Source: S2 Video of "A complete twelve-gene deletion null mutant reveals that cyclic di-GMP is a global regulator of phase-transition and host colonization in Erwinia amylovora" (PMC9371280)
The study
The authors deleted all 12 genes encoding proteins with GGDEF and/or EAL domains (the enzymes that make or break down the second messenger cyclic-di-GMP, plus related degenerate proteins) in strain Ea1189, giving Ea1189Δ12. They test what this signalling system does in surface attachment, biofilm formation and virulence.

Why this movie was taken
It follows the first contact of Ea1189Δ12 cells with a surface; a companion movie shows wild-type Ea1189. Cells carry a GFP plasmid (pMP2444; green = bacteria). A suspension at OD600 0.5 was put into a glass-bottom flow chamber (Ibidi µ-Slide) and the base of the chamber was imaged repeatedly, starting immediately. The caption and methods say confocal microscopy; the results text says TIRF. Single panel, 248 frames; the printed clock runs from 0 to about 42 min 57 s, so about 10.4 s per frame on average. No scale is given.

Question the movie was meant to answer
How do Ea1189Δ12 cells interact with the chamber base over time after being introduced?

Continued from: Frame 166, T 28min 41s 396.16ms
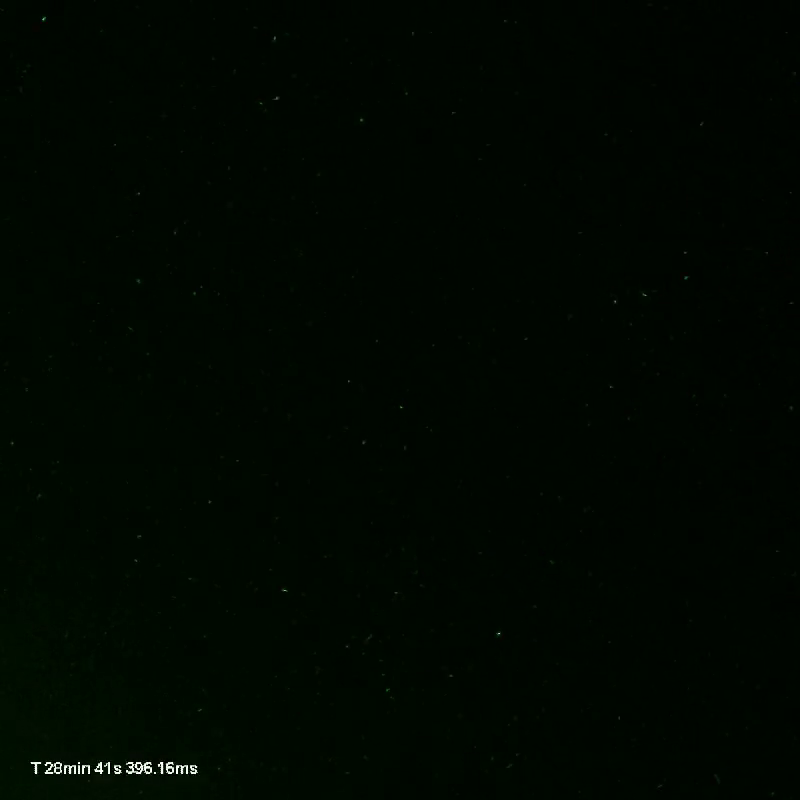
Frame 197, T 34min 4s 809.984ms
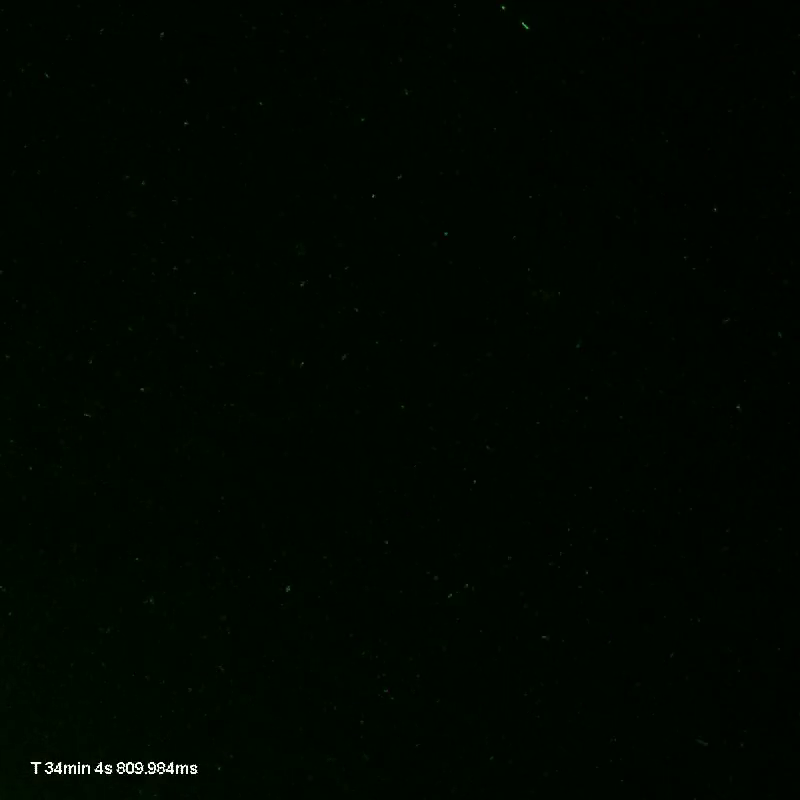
Ea1189Δ12 still has not progressed from scattered holds to accumulation at 34 min. The swivelling resident goes from level to oblique, upright, roughly level and upright again without leaving, and has held for about 25 minutes while still able to pivot. The central resident also stays in every view, as do at least six others. Most long-term residents, including the central one, have dimmed together; bleaching or slight focus drift could do this, so dimming alone is not release.

Turnover continues around them. The bright cell to the lower right of centre leaves after 30 min 36 s, ending a hold of more than 13 minutes, and two cells near the left-hand resident are gone by 29 min 34 s. A bright pair at 32 min 20 s lasts less than a minute.

A thin, curved object about five times as long as a typical rod appears left of centre at 32 min 41 s. It turns up around the same place in most frames for about a minute, swings from level to upright within 20 s, and fades at 34 min. It is probably a filament or chain loosely held or hovering near the glass, not a swimmer passing through. The bright elongated cell at the edge is new and untested.

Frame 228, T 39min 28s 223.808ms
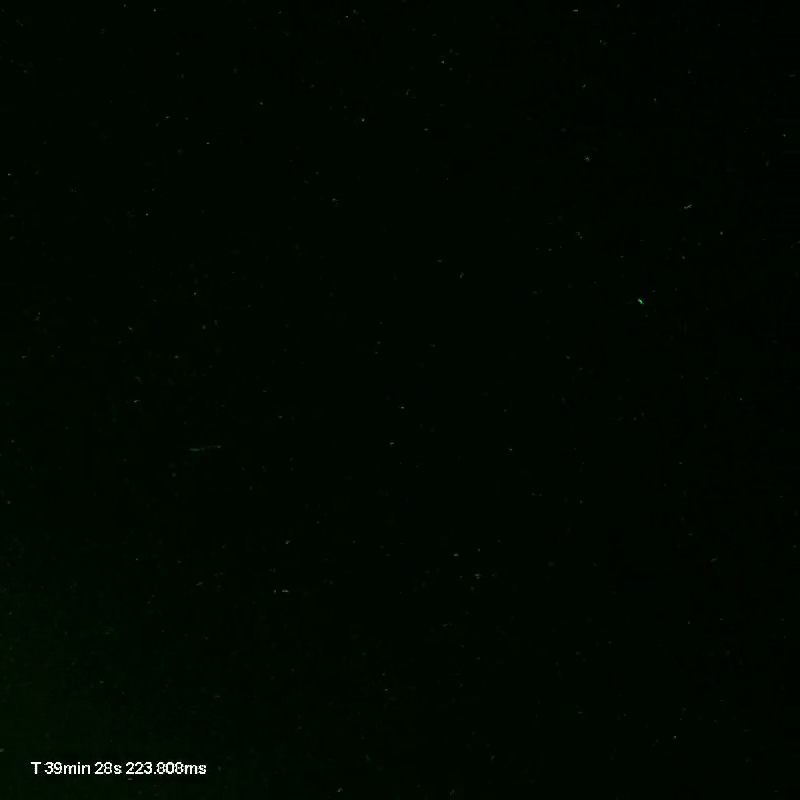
Ea1189Δ12 remains a sparse population of held cells and brief visits nearly 40 minutes after introduction. The swivelling resident is upright, oblique, level, upright and level again, so a hold of about 31 minutes still permits pivoting. The central resident and at least seven other cells keep their places, and the left-of-centre newcomer of 18 min 26 s still lies at nearly its original angle, so pivoting and fixed holds continue side by side. The bright edge cell of 34 min is gone by 35 min 49 s, and later bright cells also vanish between views. More visitors now appear at the base from frame to frame, but the number of cells that stay has not risen with them.

The long curved object recurs near the same place left of centre through to 39 min 28 s, at changing angles and sometimes faint or absent. Its middle wanders by a good part of its own length, so it is not fixed at its centre. It is probably a filament or short chain on a loose hold, or trapped close to the glass, moving in and out of focus, although repeated passers-by are possible. No clusters form.

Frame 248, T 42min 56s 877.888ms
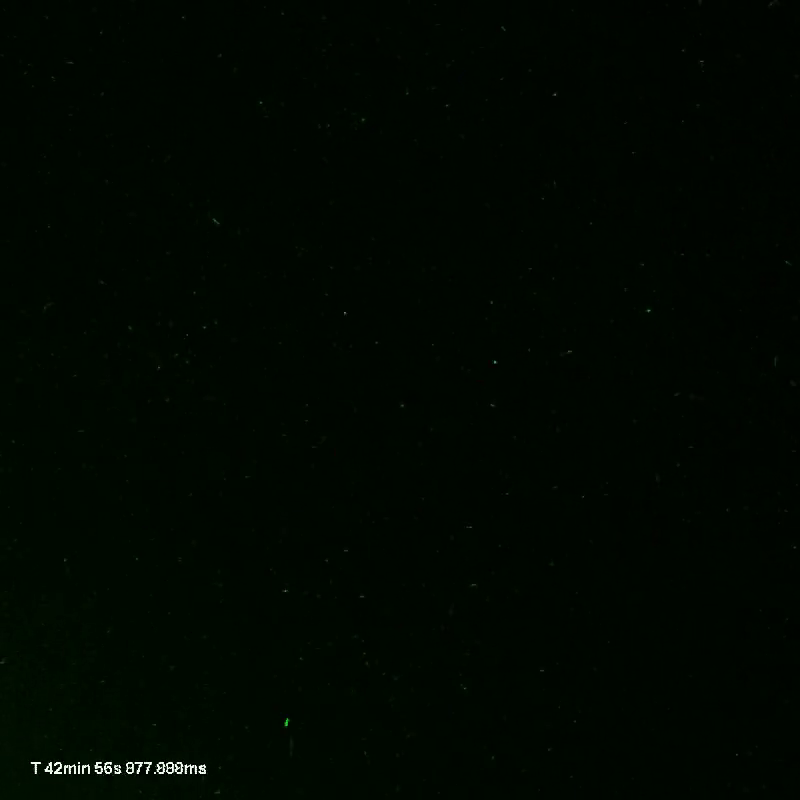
Ea1189Δ12 ends the recording with clearly more cells at the base than it began with, roughly three to four times as many, yet still scattered singly over almost bare glass. Cells that stay have increased less than visitors, so much of this traffic never becomes attachment. The swivelling resident goes from level to upright, tilts and lies level again; its spot has been occupied in every frame since 8 min 31 s, so it has pivoted there for more than 34 minutes. The central resident and several dimmer cells also persist.

The long filament or chain changes angle until 41 min 33 s, then is not evident, so it has either detached or moved out of focus. Since its first appearance it has shifted by about its own length, so its hold was loose at most. Most bright newcomers vanish between views; one near the lower edge keeps its place for the last 40 s, too briefly to call attached.

Initial holding therefore does not require the GGDEF/EAL proteins and probably uses pre-made appendages. What never appears is dense accumulation, and cells lie no closer together than chance would place them. Loss of cyclic-di-GMP could explain that, but only the wild-type comparison can test it.

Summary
Surface life in many bacteria is promoted by cyclic-di-GMP, and in E. amylovora it raises biofilm formation and lowers motility (PMC4490474). Ea1189Δ12 lacks the proteins that make or degrade it, so held cells probably relied on structures already on their surface.

At time zero the base carried about 45 clearly visible cells, and about half were still in place 31 s and 5 min later. By about 5 min the number had roughly doubled, and it reached three to four times the starting value by 15 min, with little further gain. The cells that stayed rose early, then levelled off as release matched recruitment. Long holds ended at any age: after more than 8 min (by 8 min 52 s), almost 17 min (by 17 min 54 s) and more than 18 min (by 18 min 26 s and 24 min 21 s). The central cell (from 1 min 3 s) and a pivoting cell (from 8 min 31 s) were still there at 42 min 57 s. Cells stayed scattered at random, with no clusters or microcolonies.

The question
Most individual Ea1189Δ12 contacts last under a minute; a minority hold for minutes to tens of minutes. Together they give a modest early rise, then a plateau with turnover, and no dense layer. Turnover shows best over the 10 s step at 17 min 44 s, when about half of the visible cells change and an old resident leaves. Persistence shows in the central and pivoting residents at 9 min 13 s, 28 min 41 s and 42 min 57 s.

The companion wild-type movie answers the rest: the same kind of count rises about 20-fold in 21 min and fills the field, against about fourfold here in 43 min. Fewer than half of the wild-type cells also keep their place over 10 s, so wild type does not simply stick at first touch; its gain comes from many more cells reaching and remaining at the base. This is one movie per strain, and brightness may differ between them, so the cause is supported but not proved.

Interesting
Held cells behave in two ways. The pivoting resident takes a nearly random angle every 10 s for 34 minutes, while others, such as the newcomer left of centre from 18 min 26 s, turn only a few degrees per frame. I am fairly sure of this difference. It suggests single flexible tethers beside multi-point or side-on contact; other bacteria stay on glass through several tethers that detach and re-attach in turn (PMC5491521). E. amylovora has peritrichous flagella and type I fimbriae that act early in attachment (PMC4490474). Fast imaging of Δ12 lacking flagella or fimbriae would test which is the anchor.

Residence times differ greatly among cells of one genotype. A few mostly dim spots persist from the start to nearly the end, whereas many contacts last under 10 s. Cells may differ in pre-made appendages, but sticky glass patches or fluorescent debris could contribute; my confidence is moderate. Residence-time distributions, repeat occupancy of sites and single-cell reporters for adhesins would separate these.

A curved filament or chain, about five rods long, hovers near one place from 32 min 41 s to 41 min 33 s. Long cells also appear in the wild-type movie, so they need not reflect the deletions. Membrane staining and cell-length measurements in both strains would test it.

